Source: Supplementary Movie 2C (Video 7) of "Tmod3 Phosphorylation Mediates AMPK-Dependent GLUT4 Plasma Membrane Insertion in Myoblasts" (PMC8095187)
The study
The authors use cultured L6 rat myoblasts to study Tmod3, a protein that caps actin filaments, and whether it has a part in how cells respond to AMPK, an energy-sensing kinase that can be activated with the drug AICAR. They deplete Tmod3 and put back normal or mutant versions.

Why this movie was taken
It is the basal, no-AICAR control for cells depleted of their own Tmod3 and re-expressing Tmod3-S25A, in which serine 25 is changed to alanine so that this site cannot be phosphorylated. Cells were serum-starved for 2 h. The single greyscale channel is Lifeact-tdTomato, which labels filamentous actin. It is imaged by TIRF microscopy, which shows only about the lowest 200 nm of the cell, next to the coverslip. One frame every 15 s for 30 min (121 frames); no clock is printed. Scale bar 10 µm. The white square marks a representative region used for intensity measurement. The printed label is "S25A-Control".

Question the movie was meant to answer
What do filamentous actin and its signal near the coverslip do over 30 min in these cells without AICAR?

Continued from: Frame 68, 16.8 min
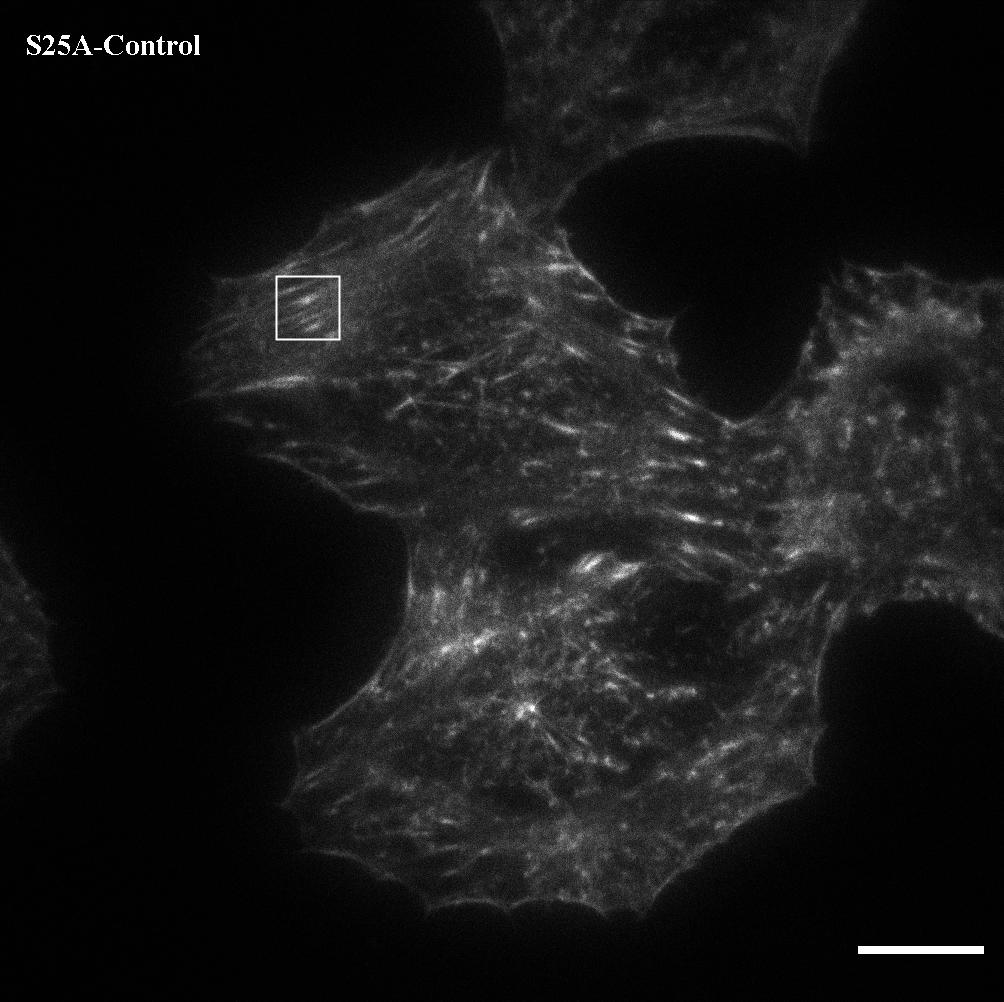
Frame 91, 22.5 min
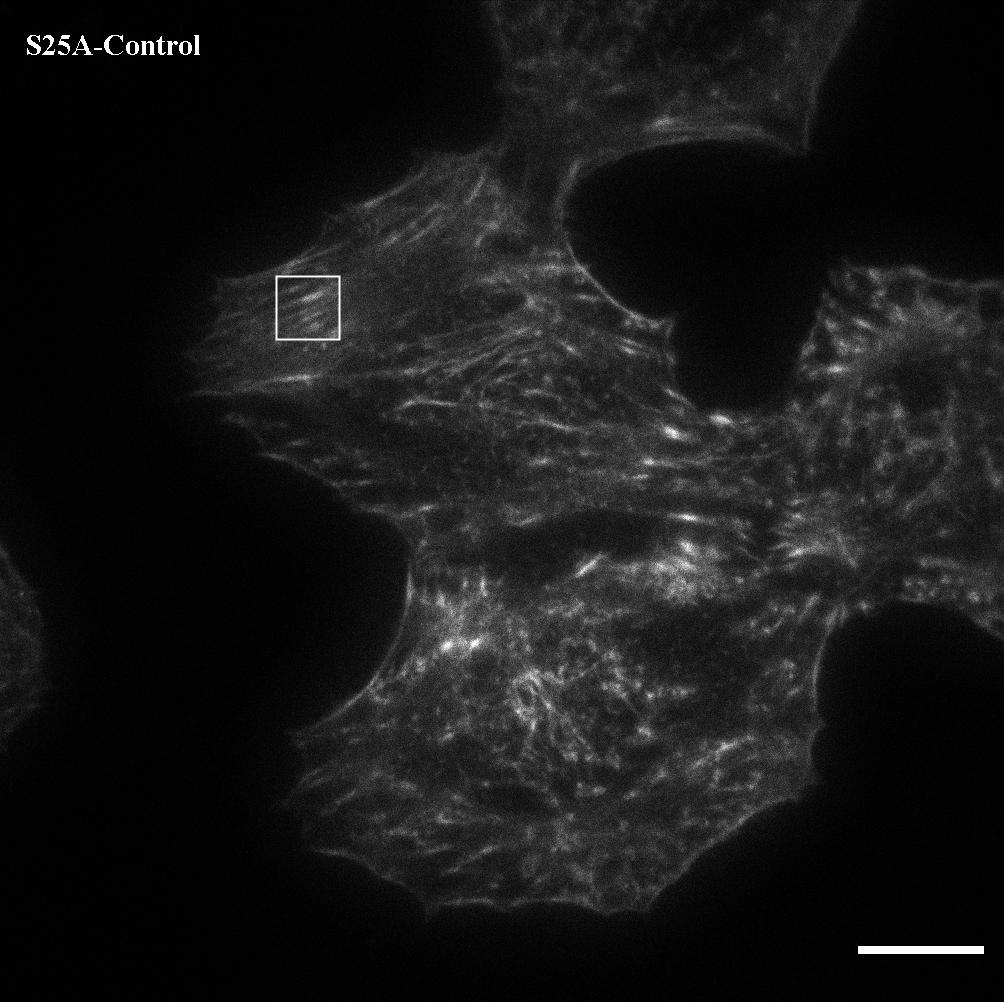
The lower myoblast is assembling a cortical actin patch where it meets the upper cell. Diffuse Lifeact signal, about 5 µm across, rises from about 21.0 min to a peak near 22.2 min, then looks more textured at 22.5 min. Such a burst probably reflects branched, Arp2/3-driven assembly in a ruffle or at the junction, although membrane settling onto the glass would look the same.

The aster's centre persists but dims from about 19 min, while a second focus appears about 2 µm away, with a loop and fine trailing strands between them. Beside the new patch, the tip of the formerly brightest bundle loses its bundled form by about 21 min; the shorter bundle next to it remains as a sliver. The patch noted earlier in the right-hand contact has become a fan of short bars, perhaps as adhesions organise its filaments under tension. A bright focus marks the filled-in corner of that contact, but fades by 22.5 min.

In the upper cell, central fragments give way to longer, aligned strands, while its concave flank becomes smoother. The measured bundles keep their places, but their region is about a tenth dimmer than in the previous minutes, while the cells as a whole barely dim. Local actin there has probably thinned or moved away from the glass.

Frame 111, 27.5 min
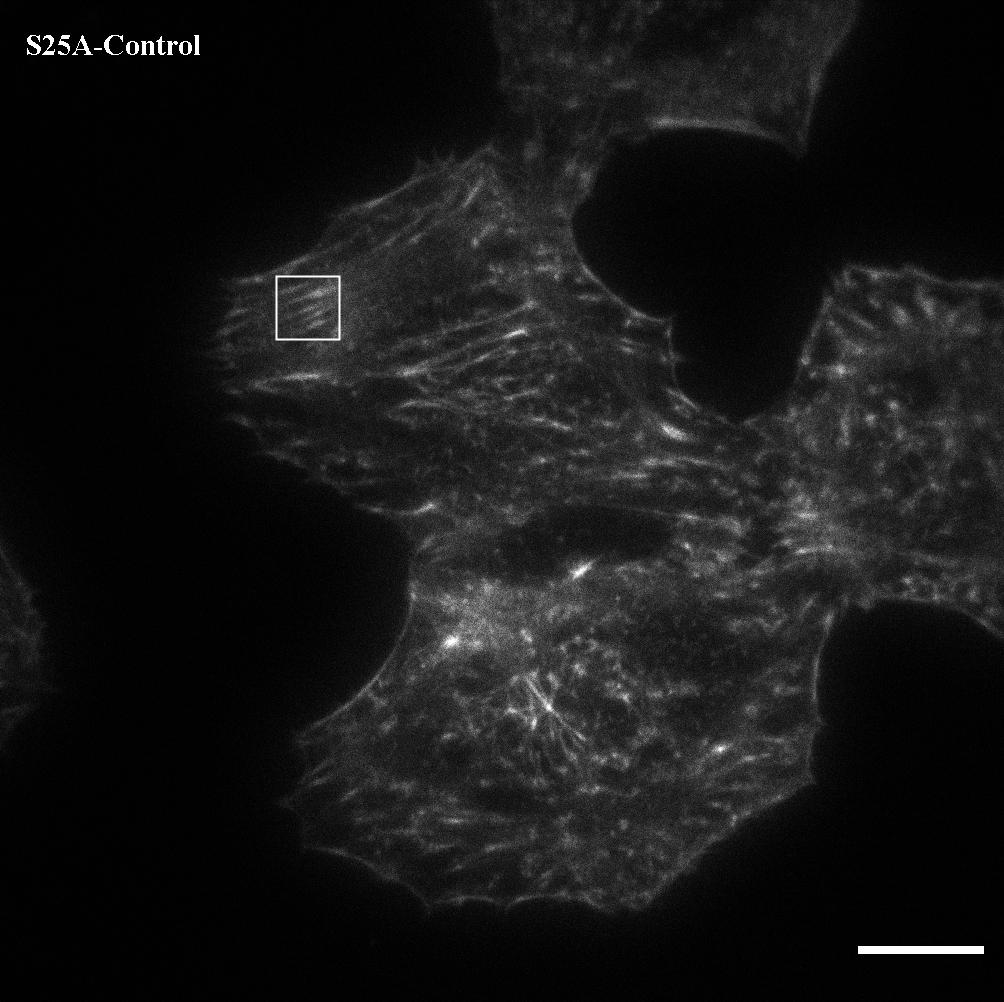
The lower myoblast is strengthening its aster again at the focus that dimmed earlier. Straight strands cross there by about 23.5 min, the focus is bright by 25 min, and both persist to 27.5 min. A centre that keeps its place while its arms change suggests a lasting nucleating or myosin-rich site.

The diffuse patch at the contact with the upper cell condenses into short bars around 24 min and has faded by about 25 min, so that burst lasted only minutes. Nearby, the lone sliver endures and brightens, while the lower cell's neck bars merge into a haze that keeps bright foci, perhaps as some bundled actin loosens into mesh.

The upper cell's end that carries the measured region draws back by 1.5-2 µm from about 23 min, leaving fine spikes that are probably retraction fibres. Its curved cable facing the top neighbour is disrupted by a local patch that builds from about 23 min, holds until 27.0 min and then fades, perhaps a brief ruffle. Its central strands become straighter and bolder.

The measured bundles persist at the dimmer level without further clear loss, despite the retraction of the margin beside them.

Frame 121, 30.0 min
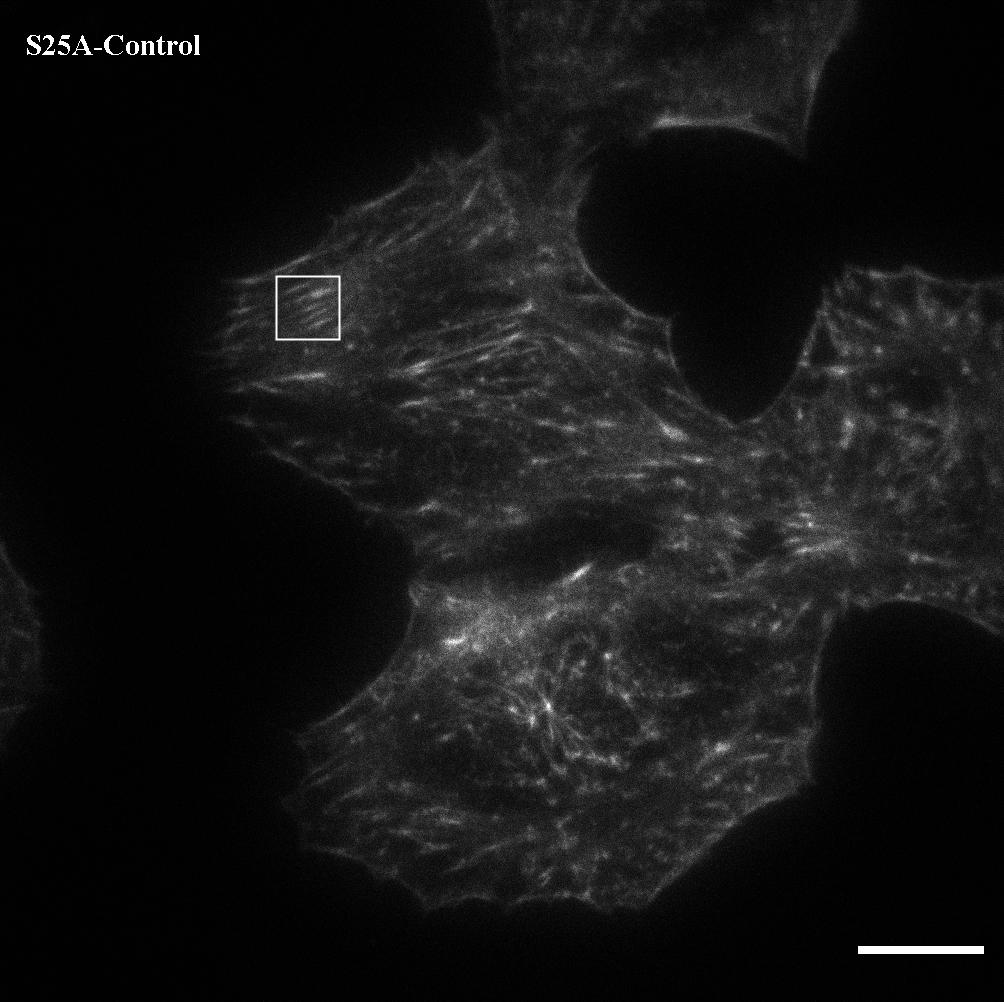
The lower myoblast keeps its aster's centre in place while exchanging the strands attached to it. The focus gains more radiating arms by 28.2 min and stays star-shaped until about 29.2 min. By 30.0 min the arms are finer, grading into a looped mesh, but the focus holds; its slight dimming is shared by the whole field and is probably focus. A fixed centre with changing arms fits a persistent nucleating or myosin-rich site, though Lifeact cannot identify it.

At the right-hand contact, the fan of bars persists within its haze, probably with its filaments held at adhesions. In the lower cell's neck, the bright focus lengthens into a short bar, so some bundled actin remains there. The upper cell loses its brightest central segment but keeps long, aligned strands.

The end of the upper cell that carries the measured region draws back slightly further, to about 2 µm in all, while the other outlines are largely preserved. The measured bundles stay in place, yet their region finishes about a fifth dimmer than at the start, against only a few per cent for the cells as a whole. Across 30 min without AICAR, actin near the coverslip thus turns over locally, with a modest local loss in this region but no sustained cell-wide gain or loss.

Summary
These myoblasts grip the coverslip with contractile actin bundles anchored at presumed adhesions, without a broad lamellipodium, while a fine ventral cortex constantly rebuilds around them. Mesh, loops and puncta changed within 15-30 s over the first 2 min. Bundles changed over minutes: the outer tip of the lower cell's brightest bundle strengthens until about 8 min, dims from about 12 min and loses its bundled form by about 21 min. A shorter bundle next to that tip outlasts it as a thin sliver to 30 min.

Actin was also gained elsewhere. The lower cell's free margin advanced about 4 µm by 5.0 min, mostly before the cables beside it weakened, and an actin-poor gap where three cells meet filled by 6.8 min. A contact patch rose from 21.0 min, peaked near 22.2 min and faded by about 25 min. An aster sharpened around 16 min, dimmed beside a second focus from about 19 min, and brightened again by 25 min. The upper cell gained long, aligned central strands while the end carrying the measured region drew back about 2 µm after 23 min. Loss at some sites and assembly at others thus coexisted, with cells remaining spread.

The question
Without AICAR, filamentous actin near the coverslip remodels continuously but shows no sustained, cell-wide rise or fall: mean signal over the cells falls only about 3%. The measured region is different. Its bundles stay in place, but its signal dips and recovers around 8-10 min, drops again around 16-18 min and ends about 20% below the start. The dim haze between bundles loses about a quarter of its signal and the bright bundles only about a tenth.

The movie answers this partly. Turnover, bundle persistence and the local dimming are clear, but TIRF cannot separate filament loss from lifting off the glass, and the whole field dims briefly about every 1.8 min, probably from focus. One small region is also a weak baseline. In the other basal movies the marked region stays nearly flat (scrambled control), fluctuates by up to about a fifth (wild-type rescue) or falls by nearly half (S25D). This single movie cannot show what S25A does or whether it alters an AICAR response.

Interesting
1. The lower cell's aster keeps a centre near one site from about 16 to 30 min, shifting only about 1 µm, while its arms change. In HeLa cells, cortical asters depend mainly on Arp2/3 and not on myosin (PMC5316839), so a lasting nucleating centre is plausible here. Persistence is fairly sure, mechanism unsure. The S25A AICAR movie also begins with an aster-like focus, so it is not peculiar to this cell. Imaging tagged Arp2/3, formin and myosin II, with CK-666 or blebbistatin, would test this.

2. The dominant bundle is lost in the lower cell while long strands align in the upper cell, and the zone between them gradually loses over a third of its dim signal. Tension may be shifting between cells, or their contact may be lifting from the glass; confidence is low to moderate. Traction-force imaging with paxillin, plus a membrane marker in TIRF and confocal, would distinguish these.

3. Clefts between the upper cell and its neighbours become smooth concave arcs, by about 9 min on the right and 15-20 min at the top. Cells may be strengthening contacts and carrying tension along their edges, perhaps a normal myoblast behaviour. The shape change is clear, its cause uncertain. Cadherin imaging and laser cutting of the edge cables would test it.

